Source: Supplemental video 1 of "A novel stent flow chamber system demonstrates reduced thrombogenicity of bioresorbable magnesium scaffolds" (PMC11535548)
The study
The authors cut coronary stents and magnesium scaffolds in half, seal each half in a channel slide against a glass coverslip, and pump human platelet-rich plasma through the channel to compare how platelets interact with different device materials. All devices share one design, with struts 150 µm wide and 150 µm thick.

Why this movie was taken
It is part of the description of the flow chamber, made to look at live platelet flow next to the device. One video was taken where the strut crown contacts the coverslip, the other along the strut length; this file is probably the first. Single panel, live colour camera video (Nikon Eclipse Ts2R, DS-Fi3 camera), with no fluorescent marker described. In the experiments plasma recirculates at a shear stress of 10 dyn/cm². Which device is shown, the frame interval and the scale are not stated.

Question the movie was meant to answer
How do platelets move past this part of the device under flow?

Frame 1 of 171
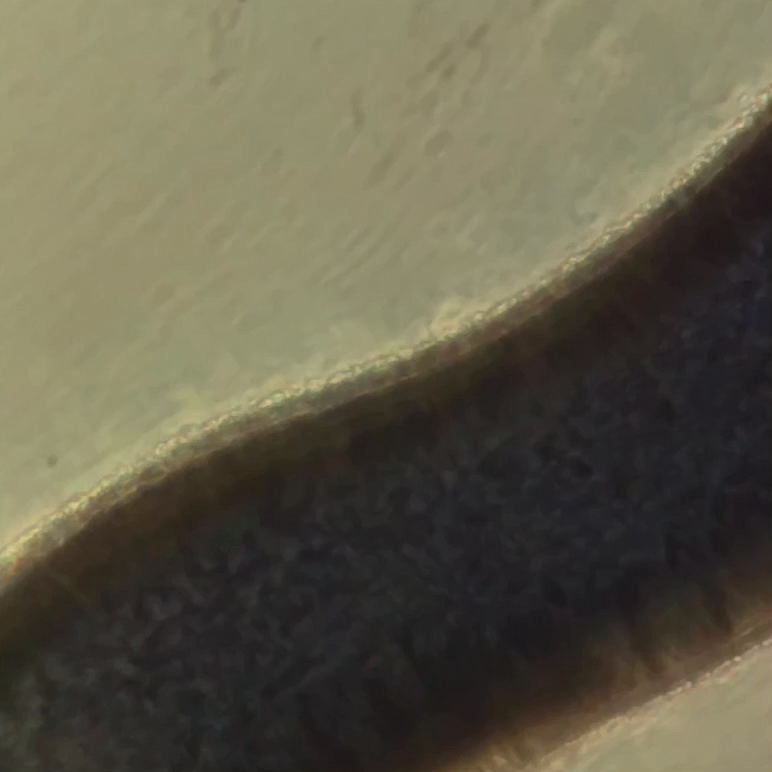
Human platelets in plasma are being carried past a coronary device strut, a foreign surface that can capture them. Platelets are anucleate discs about 2–3 µm across that normally circulate at rest. On an implant, plasma proteins such as fibrinogen and von Willebrand factor adsorb within seconds. In other work, platelets tether to this layer through GPIb and integrin αIIbβ3, then activate, spread and recruit more platelets. Flow sets both how fast platelets arrive and how strongly they are pulled off, and a 150 µm thick strut disturbs it, leaving slower zones beside its walls where platelets may linger. The movie probes which platelets pass and which stay.

Platelets, or small clusters of them, already appear to be in transit: faint elongated marks in the open plasma lie roughly parallel to the strut, as expected if cells are blurred along streamlines, though one frame cannot give their direction or speed. The strut blocks the light, so only its margins are informative. Both margins carry a beaded rim, with grains close to platelet size if the dark band is 150 µm wide. These are possibly adherent platelets, but surface roughness or refraction at the edge could look the same. No large thrombus protrudes into the plasma.

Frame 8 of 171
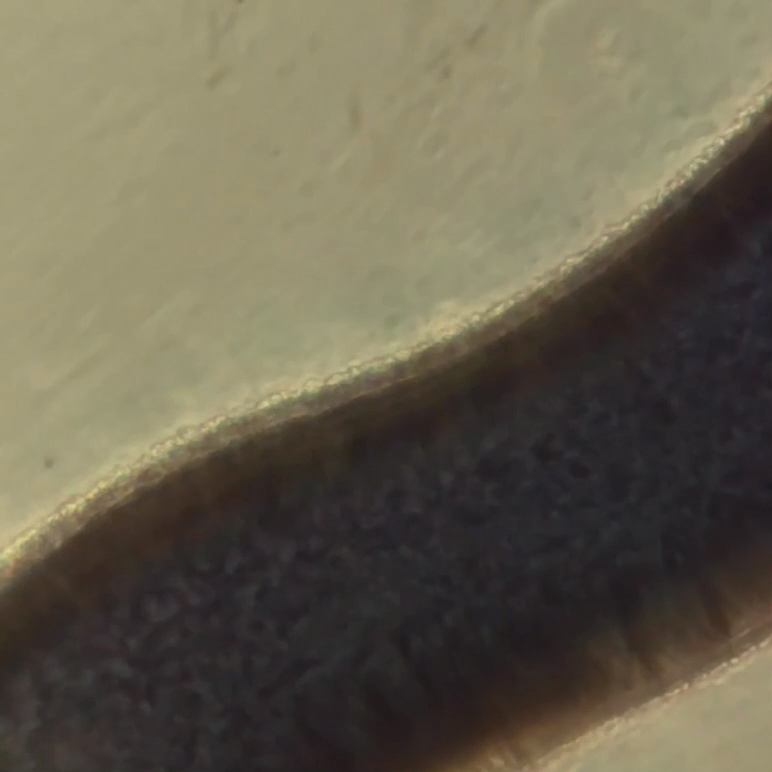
Most platelets are being swept past the strut without stopping, from the steeper stretch of its curve toward the bulging one. Single streaks in the open plasma are hard to follow, but their pattern shifts by nearly 20 µm per frame if the dark band is 150 µm wide. Compact marks close to the steep wall can be followed in steps of about 6 µm. Wall drag would produce this difference, so the rounder cells there are probably the slower ones.

One dark body against the steep rim behaves differently. About 11 µm long, it creeps only some 5 µm in seven frames while its neighbours pass. It could be a small platelet cluster held by short-lived bonds, or cells idling in the slowest fluid beside the wall.

One correction: several darker marks in the open plasma that I counted as possibly in transit stay put, so they are not flowing. They may be platelets or small aggregates held on the coverslip, or dirt.

The beaded rim itself keeps its pattern and stays with the strut, which favours surface texture over arriving cells.

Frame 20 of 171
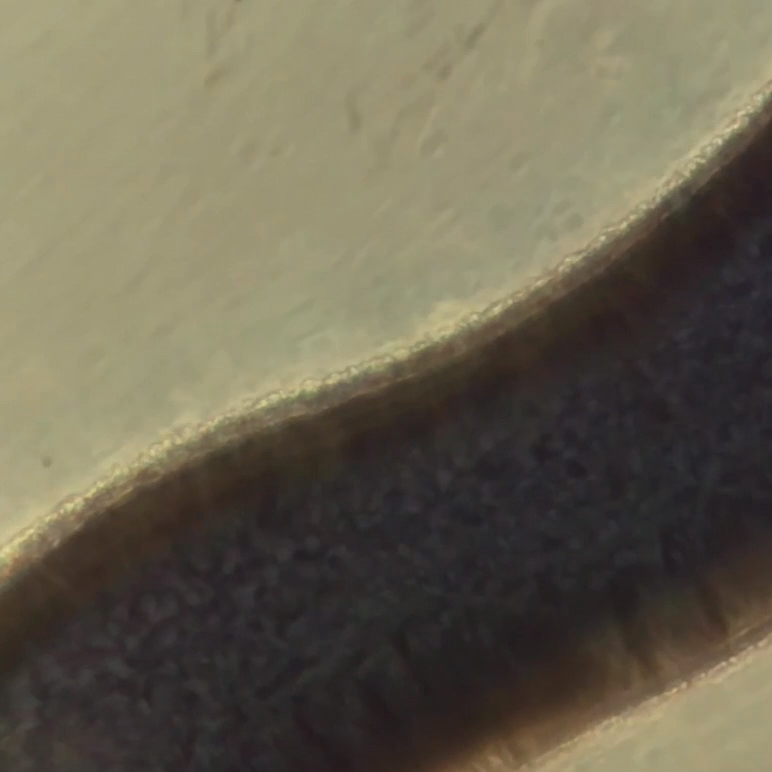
Platelet transit continues in the same direction, and the slow body on the steep rim is now clearly travelling with it. It slides along the edge by about 1 µm per frame, while cells a few tens of micrometres off the wall advance about 7 µm and those in the open plasma about 18 µm. This body is therefore not firmly anchored. It may be rolling on short-lived GPIb or integrin bonds, but fluid within a cell's width of a wall is also very slow, so hydrodynamic drag alone could explain it.

No deposit builds on the beaded rim. The supply to the wall may be part of the reason. In whole blood, red cells push platelets outward toward surfaces; platelet-rich plasma has few red cells, so most platelets probably follow streamlines past the strut.

Several compact, rounded marks lie in the plasma just off the wall, where slow cells would blur least, though focus can also make cells look round. The fixed marks farther out have not grown.

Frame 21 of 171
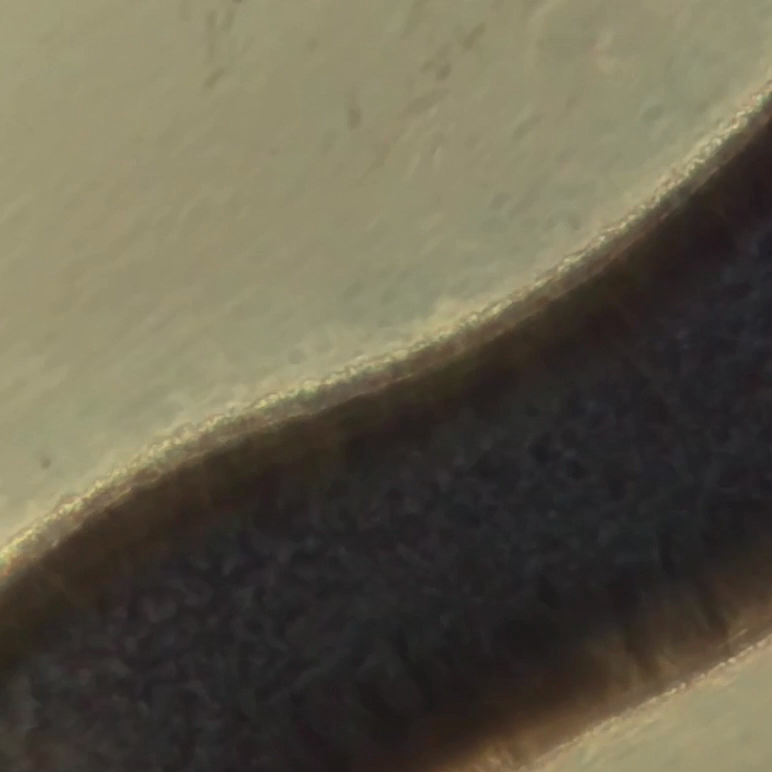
The platelets just off the strut wall are moving past it, not settling on it. The rounded marks there have left their places, and several can be paired with marks about 5–6 µm farther along, toward the bulging stretch. That is two or three platelet diameters, far less than cells in the open plasma travel, so these cells are slowed beside the wall but not stopped. A platelet held by activated αIIbβ3 should have stayed put.

The body sliding on the steep rim has also advanced, by roughly 2–3 µm. Its speed lies well below that of cells only slightly farther out. Brief GPIb tethers, which form and break quickly, would slow a cell in this way; so would the still layer of plasma against the wall, and one step cannot tell these apart.

The beaded rim keeps its pattern and the fixed marks farther out remain, so no lasting capture is visible over this single interval.

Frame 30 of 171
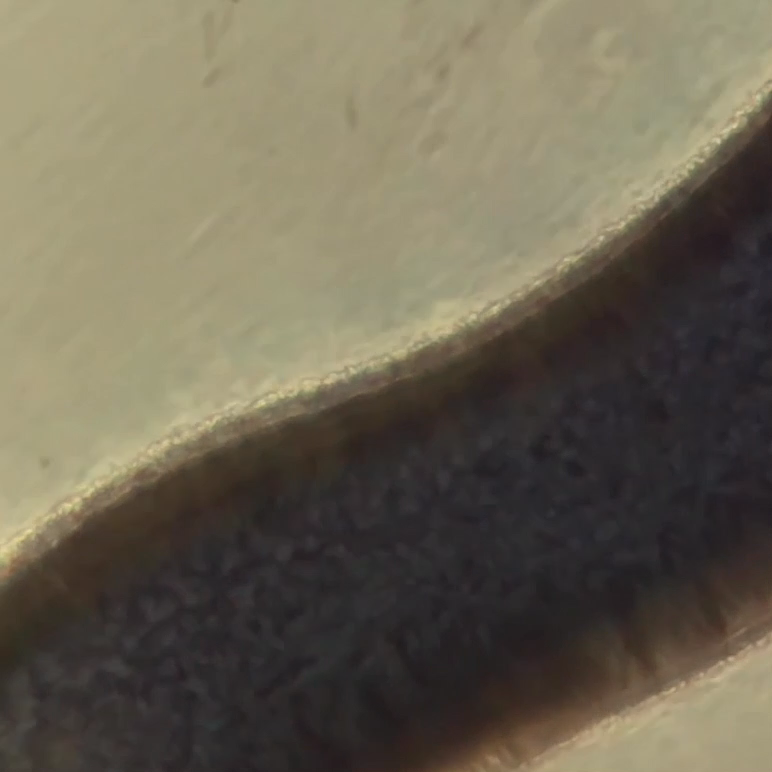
Platelets keep streaming past the strut, and the body on the steep rim has speeded up: it now slides about 2 µm per frame along the edge, followed by other small dark grains. A bound cell losing some of its attachments would accelerate like this, but so would a loose one carried along the curve into faster plasma. Either way it is moving on rather than seeding a growing layer.

Farther from the wall, compact marks give way to fainter, drawn-out ones. Cells off the steep wall advance about 8 µm per frame and some farther out about 15 µm, so distance from the wall explains part of the mixture of shapes. It is not the whole cause, because rounded and drawn-out marks share the same zone; platelets at different depths, or in and out of focus, probably contribute.

The beaded rim and the fixed marks show no lasting growth, so firm capture remains undetected.

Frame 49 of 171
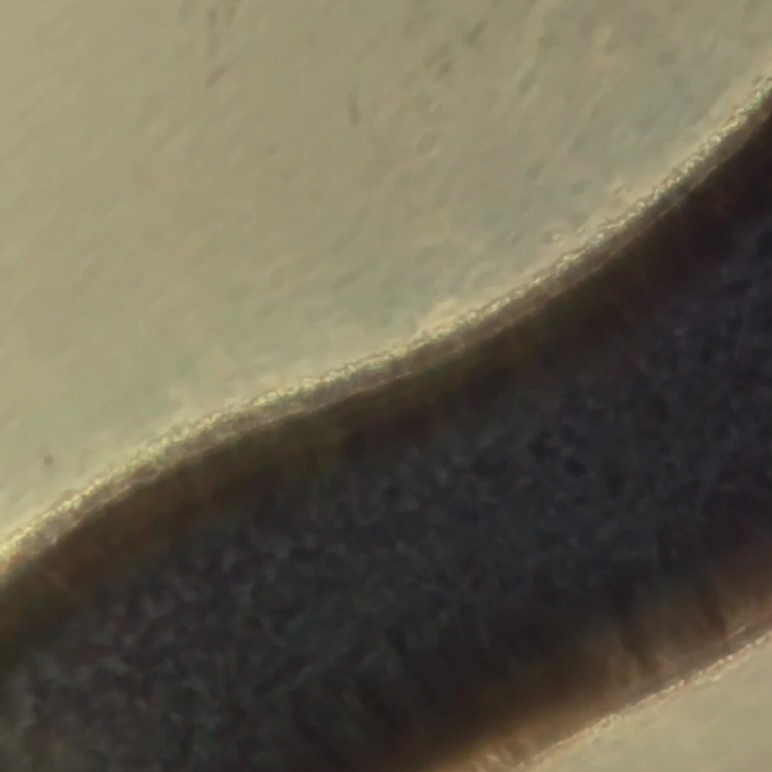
Flow carries platelets along the strut at clearly different rates here. The small grains on the steep rim are not brief flickers: several slide along the edge by about 2 µm per frame, and the body followed since the start reaches the lower end of this stretch. None stops for good, so they are slow travellers, not αIIbβ3-anchored cells, and rolling on brief bonds or wall drag could slow them.

Partway through, a larger dark body about 11 µm long enters from the open plasma and closes on the steep wall, advancing roughly 7 µm per frame over several frames. It is too big for one platelet: a small aggregate or a residual blood cell is likelier. Its path runs steeply inward rather than parallel to the wall, so this recess in the strut's curve receives cells from the stream outside. Its outline changes near the wall, and I cannot follow it with confidence from there.

Farther along, the slight projection keeps its shape without clear growth, so it may be strut texture.

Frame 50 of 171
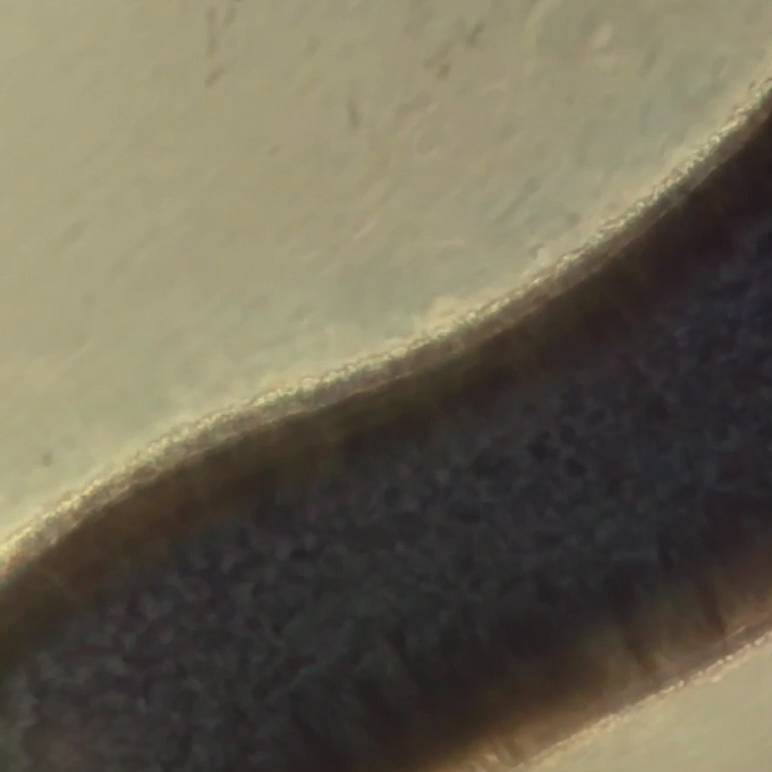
Platelets near the strut move on along it again, with no lasting capture over this single interval. A compact body just off the steep wall has advanced about 9 µm toward the bulging stretch, and narrow streaks roughly parallel to the strut now lie farther out. Slow and fast cells therefore share this zone, with the slower ones nearer the wall.

At the rim, the small grain on the steeper stretch now sits about 2 µm along the edge, continuing a slide that had already begun. This looks like one object creeping, not two different cells. In other work, platelets on von Willebrand factor move in just this stop-start way as GPIbα bonds form and break (PMC5527092), but a loose cell dragged by the thin slow layer beside the wall could match it. Either way, it was not firmly held.

The slight projection keeps its position and approximate size, so it remains either an existing deposit or strut texture.

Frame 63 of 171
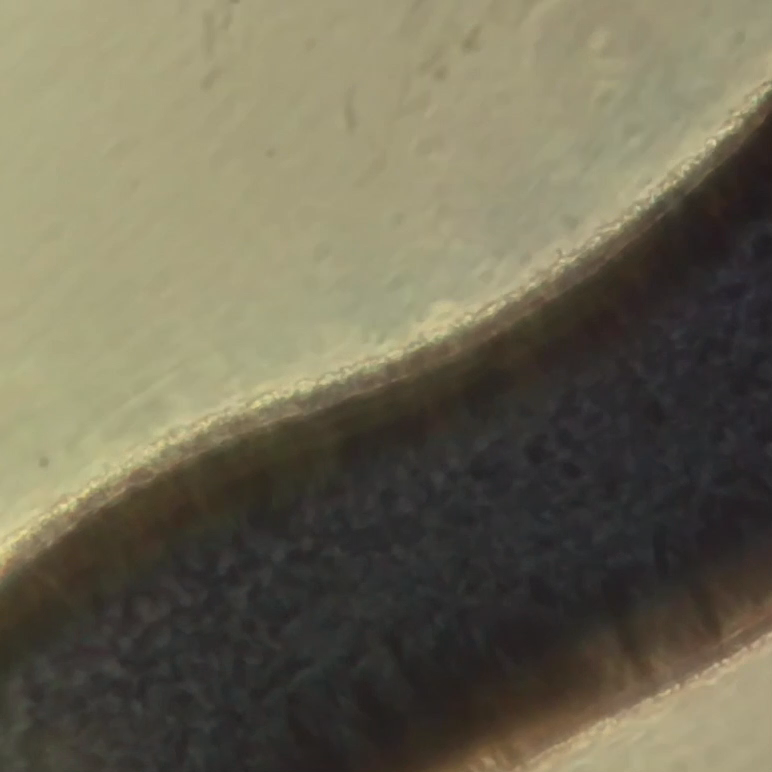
Platelets continue to be carried past the strut, and one rim grain on the steeper stretch shows a stop-start course. It stays almost still for about five frames, then slides along the edge by roughly 2 µm per frame. A platelet held briefly and then let go would do this, as would a loose cell leaving a stagnant pocket in the rough edge. It ends as the darker grain now visible there, so these repeated rim marks are largely one moving object rather than separate brief visits.

A long, faint streak now lies just off the wall along the bulging stretch, parallel to it. It spans roughly 25 µm, about ten platelet diameters. If it is one cell blurred during the exposure, plasma beside this outward curve is fast, while the steep stretch, which curves inward, is slower. That cell may also be well above the coverslip, where drag is weaker.

The slight projection has not clearly grown, so it shows no platelet recruitment.

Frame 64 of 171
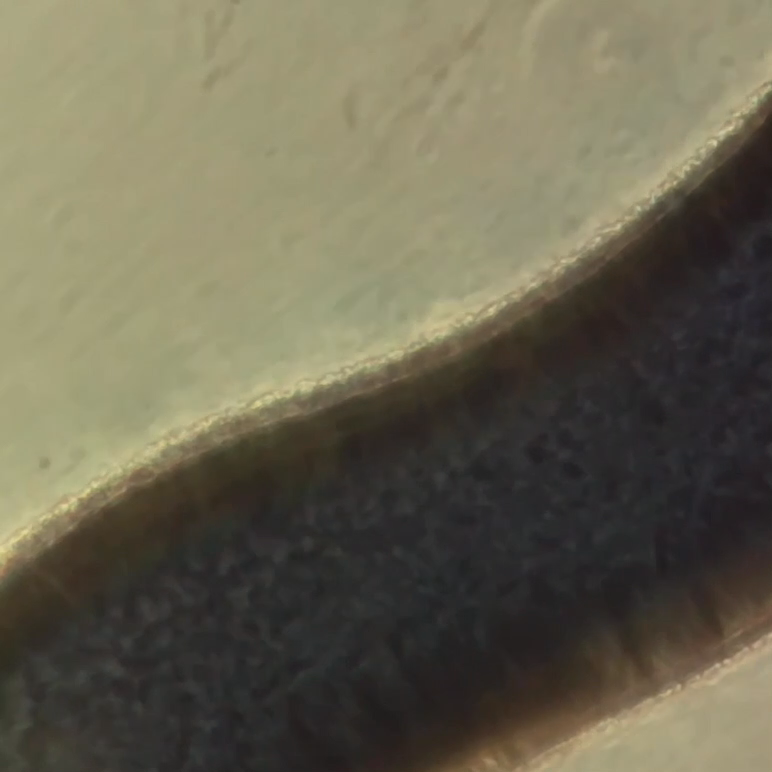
Flow moves the near-wall platelets on again within one frame interval, and the strut gains no visible deposit. The long streak beside the bulging stretch is gone, with no matching streak I can pair with it. That supports a fast-moving cell or small cluster rather than an anchored fibrin strand or a scratch, which should have stayed.

Off the steeper wall, the pattern of cells shifts by about 6 µm toward the bulging stretch, so cells there were displaced rather than lost. The darker rim grain has moved as well, by roughly 3 µm along the edge, and is fainter. It is neither anchored nor free at the speed of its neighbours, which fits rolling contact or very close passage along the wall.

The slight projection and the fixed marks farther out persist without clear growth, so neither shows platelets being recruited.

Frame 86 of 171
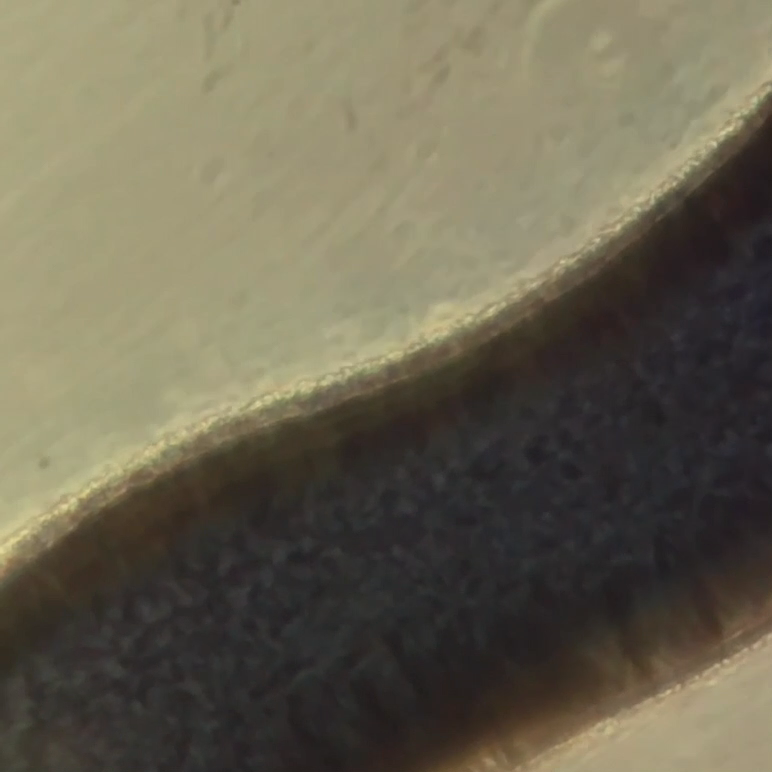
Platelets are still being exchanged past the strut without building a deposit. Rounded marks have returned to the plasma off the steeper wall, but they keep travelling toward the bulging stretch, so the return of compact shapes does not mean cells have stopped.

A dark cell or small cluster comes onto the steep rim late in the interval. It moves about 3 µm per frame at first and then slows to little more than 1 µm per frame as it hugs the edge. Slowing on contact is what early platelet tethering would look like, although moving closer to the wall would also slow a loose cell.

The slight projection looks fuller at some moments and flatter at others, but shows no steady growth. The fixed marks farther out hold their positions without enlarging.

In other work, a thrombus grows when activated platelets release ADP and thromboxane A2, which activate αIIbβ3 on arriving cells. Here flow probably dilutes any such signals, or too few platelets are held to produce them; this view cannot tell which.

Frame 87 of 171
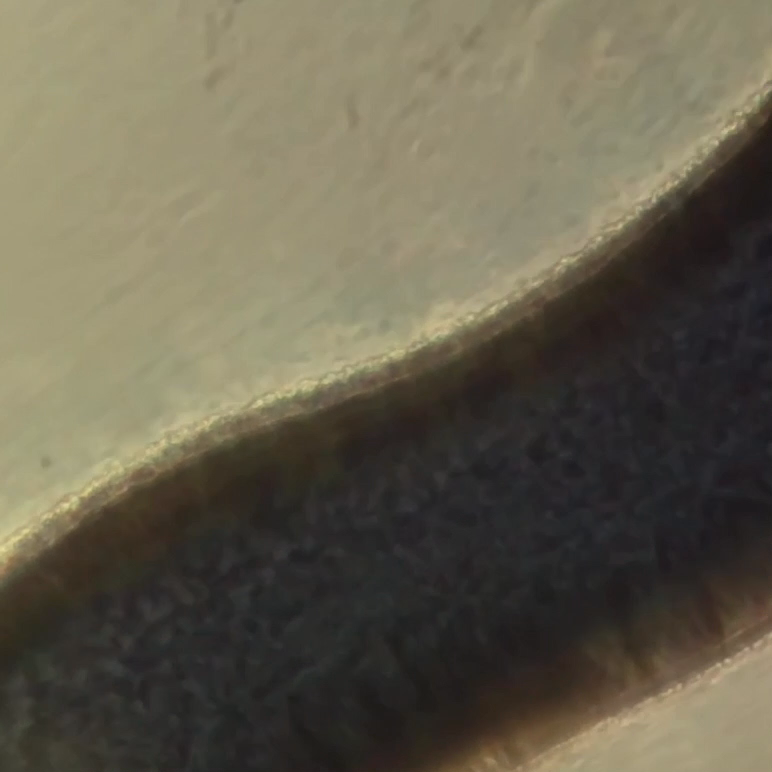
Flow again moves the platelets along the strut within one frame interval. Near the slight projection the pattern shifts by about 9 µm, and in the open plasma by about 18 µm, both toward the bulging stretch. The mixture of rounded marks and short streaks therefore goes with real differences in speed, with cells slower near the wall. The dark cell on the steep rim advances only 1–2 µm, so it is still creeping along the edge and is not attached.

Farther out, a broad, faint rounded outline with a brighter centre has become less distinct, but it keeps its place, as it has through the movie so far. It is probably a fixed, out-of-focus object rather than a passing aggregate.

The rim grains look crisper along much of the strut, and the fixed marks in the plasma sharpen too, so focus or image sharpness is likelier than platelets arriving everywhere at once. The slight projection does not enlarge.

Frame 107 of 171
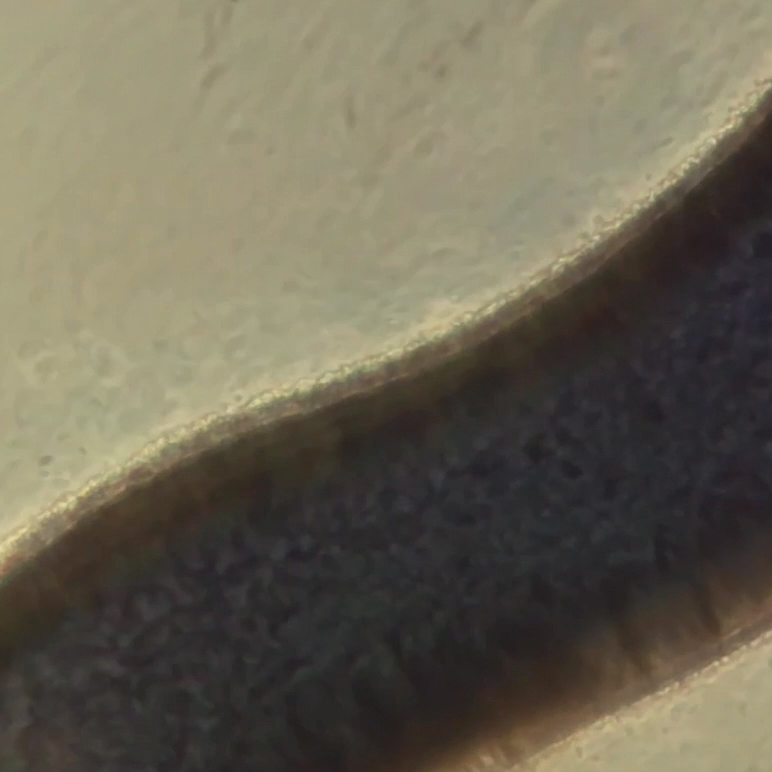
Platelets are still passing the strut without accumulating on it, but several now creep along the steep rim. The dark cell seen there earlier continues at little more than 1 µm per frame, and a pair of small dark specks farther along moves at a similar rate while cells in the open plasma advance about 18 µm. These specks have therefore been present for several frames, and are sliding or rolling rather than arriving suddenly or standing still.

The last frame is different across the whole view. Rounded outlines crowd the plasma off the bulging stretch, and the streaks in the open plasma lose their usual alignment at the same moment. A brief disturbance of the flow, or a change in exposure, would do this everywhere at once; local capture beside the strut would not.

The compact mark beside the slight projection did not persist, and the projection has not clearly grown. A small dark spot off the bulging wall keeps its place: a held platelet or cluster on the coverslip, or dirt.

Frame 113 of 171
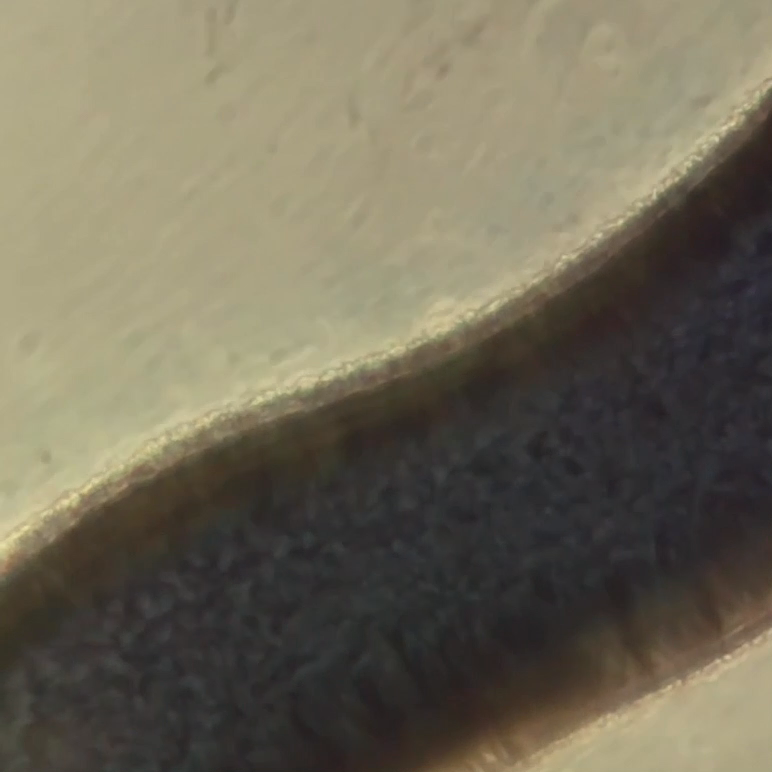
Flow recovers quickly from a disturbance that affected the whole view. The crowd of rounded platelets off the bulging stretch is gone after one frame, and for the next two frames most streaks lie at an unusually shallow angle, both beside the strut and in the open plasma. Over the following frames they return to their usual steeper course. Because all zones turned together, a short change in flow direction, perhaps from the pump, is likelier than cells at different depths coming into view.

Afterwards cells off the bulging stretch again travel about 15–20 µm per frame, so the rounded ones had not been captured.

The dark specks on the steeper rim persist through this, still sliding slowly along the edge at about 1.4 µm per frame. They are neither washed off nor arrested, as expected for cells in rolling contact or very close to the wall. The slight projection shows no steady growth, and the dark spot off the bulging wall stays put.

